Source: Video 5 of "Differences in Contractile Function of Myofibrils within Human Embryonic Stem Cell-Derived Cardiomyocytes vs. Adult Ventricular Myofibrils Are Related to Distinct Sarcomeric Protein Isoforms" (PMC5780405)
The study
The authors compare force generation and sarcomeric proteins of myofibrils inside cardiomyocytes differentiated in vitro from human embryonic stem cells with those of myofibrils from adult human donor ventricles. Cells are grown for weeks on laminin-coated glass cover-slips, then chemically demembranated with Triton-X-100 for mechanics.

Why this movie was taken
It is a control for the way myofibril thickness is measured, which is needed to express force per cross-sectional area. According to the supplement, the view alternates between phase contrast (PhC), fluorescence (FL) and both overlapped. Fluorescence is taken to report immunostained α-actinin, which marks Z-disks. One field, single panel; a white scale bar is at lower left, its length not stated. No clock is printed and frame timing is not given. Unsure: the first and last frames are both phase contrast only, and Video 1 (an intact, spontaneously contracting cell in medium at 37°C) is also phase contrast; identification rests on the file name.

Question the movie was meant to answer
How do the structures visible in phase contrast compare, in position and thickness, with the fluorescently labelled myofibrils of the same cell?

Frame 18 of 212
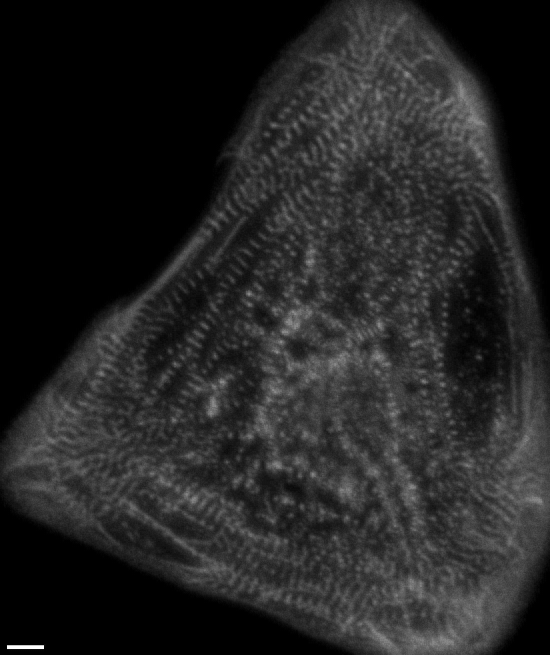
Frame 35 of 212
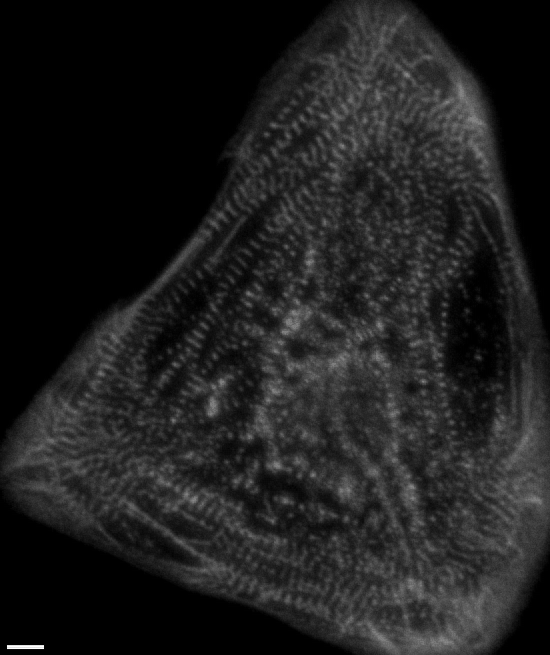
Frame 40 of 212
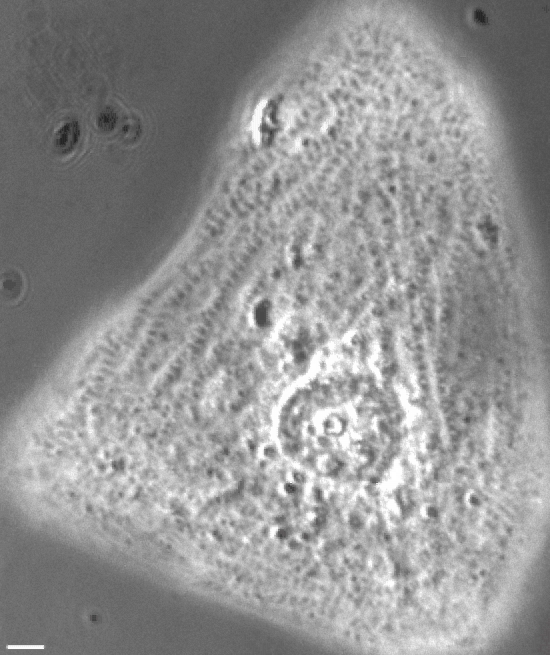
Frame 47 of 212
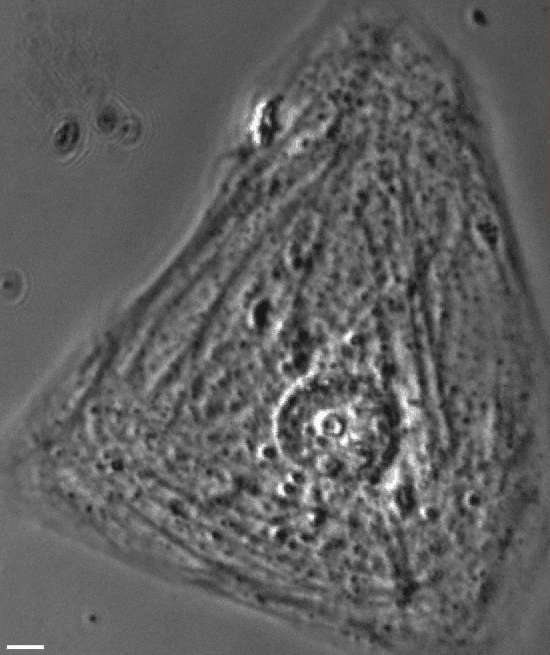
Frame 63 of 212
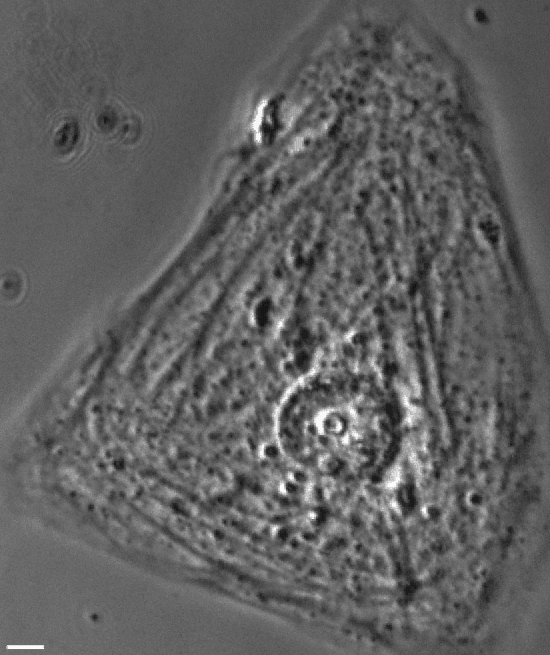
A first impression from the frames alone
A well-ordered field of sarcomeres has almost no counterpart in phase contrast. Seen: in α-actinin alone (18-35, 78-96, 145-172) this region holds closely spaced wavy bands, like a fingerprint, fanning toward a bright point at the edge. In phase contrast alone (1-9, 47-63, 112-128, 198-212) the same cytoplasm is smooth and granular with few strands, although faint stripes appear in the overlaps. Established: phase contrast depends on optical path, so very thin myofibrils can give little contrast. Inference: a thin sheet of aligned myofibrils may be invisible without label. The notes stress dense strands that lack Z-disks; this is the opposite error. Phase contrast would then favour thick bundles and undercount contractile material in flat parts of the cell.

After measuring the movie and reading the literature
Flat sarcomere sheet lacks phase-contrast strands
In one labelled stem-cell-derived heart cell, a well-ordered field of sarcomeres near the edge shows few of the dark strands that mark other muscle fibrils in phase contrast, although most of its labelled bands still leave a weak dark trace that only measurement reveals.

What could not be tested comes first: this is one region of one cell at one focus, with no thickness measurement, no myosin stain and no other movie pairing phase with label. The cause is therefore inferred.

The cell is a spread, triangular stem-cell cardiomyocyte stained for alpha-actinin. Between nucleus and right edge the label shows regular wavy bands. They are real: order is high (percentile 81-97 in four sampled windows), and spacing, 8.5 px, matches that elsewhere, so they are probably ordinary sarcomeres.

Elsewhere many myofibrils appear in phase as dark strands. Here strand area is 0.11, and 0.03 just below, against 0.16-0.26 at left; but the band-rich top has only 0.09. The first reader is right that few strands are present, and phase alone has no oriented periodicity above the null.

'Almost no counterpart' is nevertheless too strong for the whole region. Bands sit on phase-dark pixels: r=-0.33, about six null standard deviations, in the opening phase block as well. The counterpart nearly vanishes only in the clearest 34 by 42 px patch, chosen after looking: slope -0.16 against about -0.75, borderline against shifted controls. Such dark coincidence is not specific to sarcomeres, since the actinin-poor patch with scattered puncta has r=-0.58. Stripes in overlap frames are added fluorescence: overlap equals phase plus 0.97 label, R2 0.99.

Thin myofibrils giving little optical path is the best guess, about even odds. Strand area rises with distance from the edge (rho 0.72), but granules do too. Against it, the dark signal per unit label hardly depends on that distance (-0.11), and the anticorrelation is stronger near edges. Of the 328 best-ordered windows 88 have under 10% strand area, only slightly above the cell at large and equivalent to about 5 of 19 independent windows. Strands also favour labelled area (0.25 against 0.13), as the authors would expect. Masking by granules and halo, or focus, remain open.

The paper takes area from dark traces and cites Video 5 for equal thickness. Equal thickness where strands are seen does not establish that every sarcomere is seen. Figure 1B looks similar by eye. Mechanics used elongated, pre-stretched cells, so no bias in the published forces is shown; an undercount would lower true specific force, already below adult (42 against 94 kPa), and widen that difference (inference).

That transmitted light resolves sarcomeres less well than label is known. This is a modest methodological caution. The deciding test is a phase z-stack with myosin staining and local height in many elongated cells.

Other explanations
(a) Masking by granules, halo and shading-off, about 20%. For: in the clear patch total phase texture (sd 8.2) far exceeds the FL-predicted part (sd 1.3); the dark signal is present but unseen in the wider region. Against: strands stay visible in other granular parts. (b) Focus or height mismatch, about 20%. For: single focus, no z-stack. Against: FL bands and phase granules both look sharp there. Cannot be excluded. (c) Premyofibrils or alpha-actinin arrays without full thick filaments, about 5%. Against: spacing equals that elsewhere. For: no myosin or titin stain exists for this cell. (d) Display or splice artefact, under 5%: opposed by checks.

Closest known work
Nearest opened: PMC5780405 (source): same cells, same PhC/FL pairing, states agreement in thickness; does not report label-only sarcomeres. PMC6485312 SarcTrack (opened at passages): fluorescence resolves individual hiPSC-CM sarcomeres 'at far higher resolution than can be achieved by bright-field techniques'; same general limit, but about tracking, not myofibril area. PMC8523047 Sarc-Graph (opened at passages): misaligned sarcomeres, other brightfield assays. PMC4718571 (opened at passages): premyofibrils assemble at spreading edges; bears on rival (c). PMC10771368 (opened, no match). PMC4553338 (not opened, abstract only): label-based myofibril organisation. Left as new: only a measured, single-cell instance in this movie of ordered labelled sarcomeres with few phase strands, and that the overlap frames are a plain sum. Search limited to 10 title/abstract queries.

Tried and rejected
Fourier coherence in 40-px windows picked frequencies at the band edge (9.4 px), so its period is not used; its antiphase fraction in the fingerprint, 0.49 against null 0.32-0.38, agrees weakly with the dark-band result, while phase anisotropy there, 1.20, equals the null (1.12-1.27): phase alone shows no oriented periodicity in the fingerprint, which supports the first reader. A check's period also sat at the band edge; spacing was re-measured by neighbouring peaks. A check stopped on the zero-FL background after printing the cell regions. Bleed-through, drift and saturation do not explain the effect. The strand threshold is relative (top 20% in the cell), so fractions are comparative only; no distance-matched or granule-masked strand test was run.

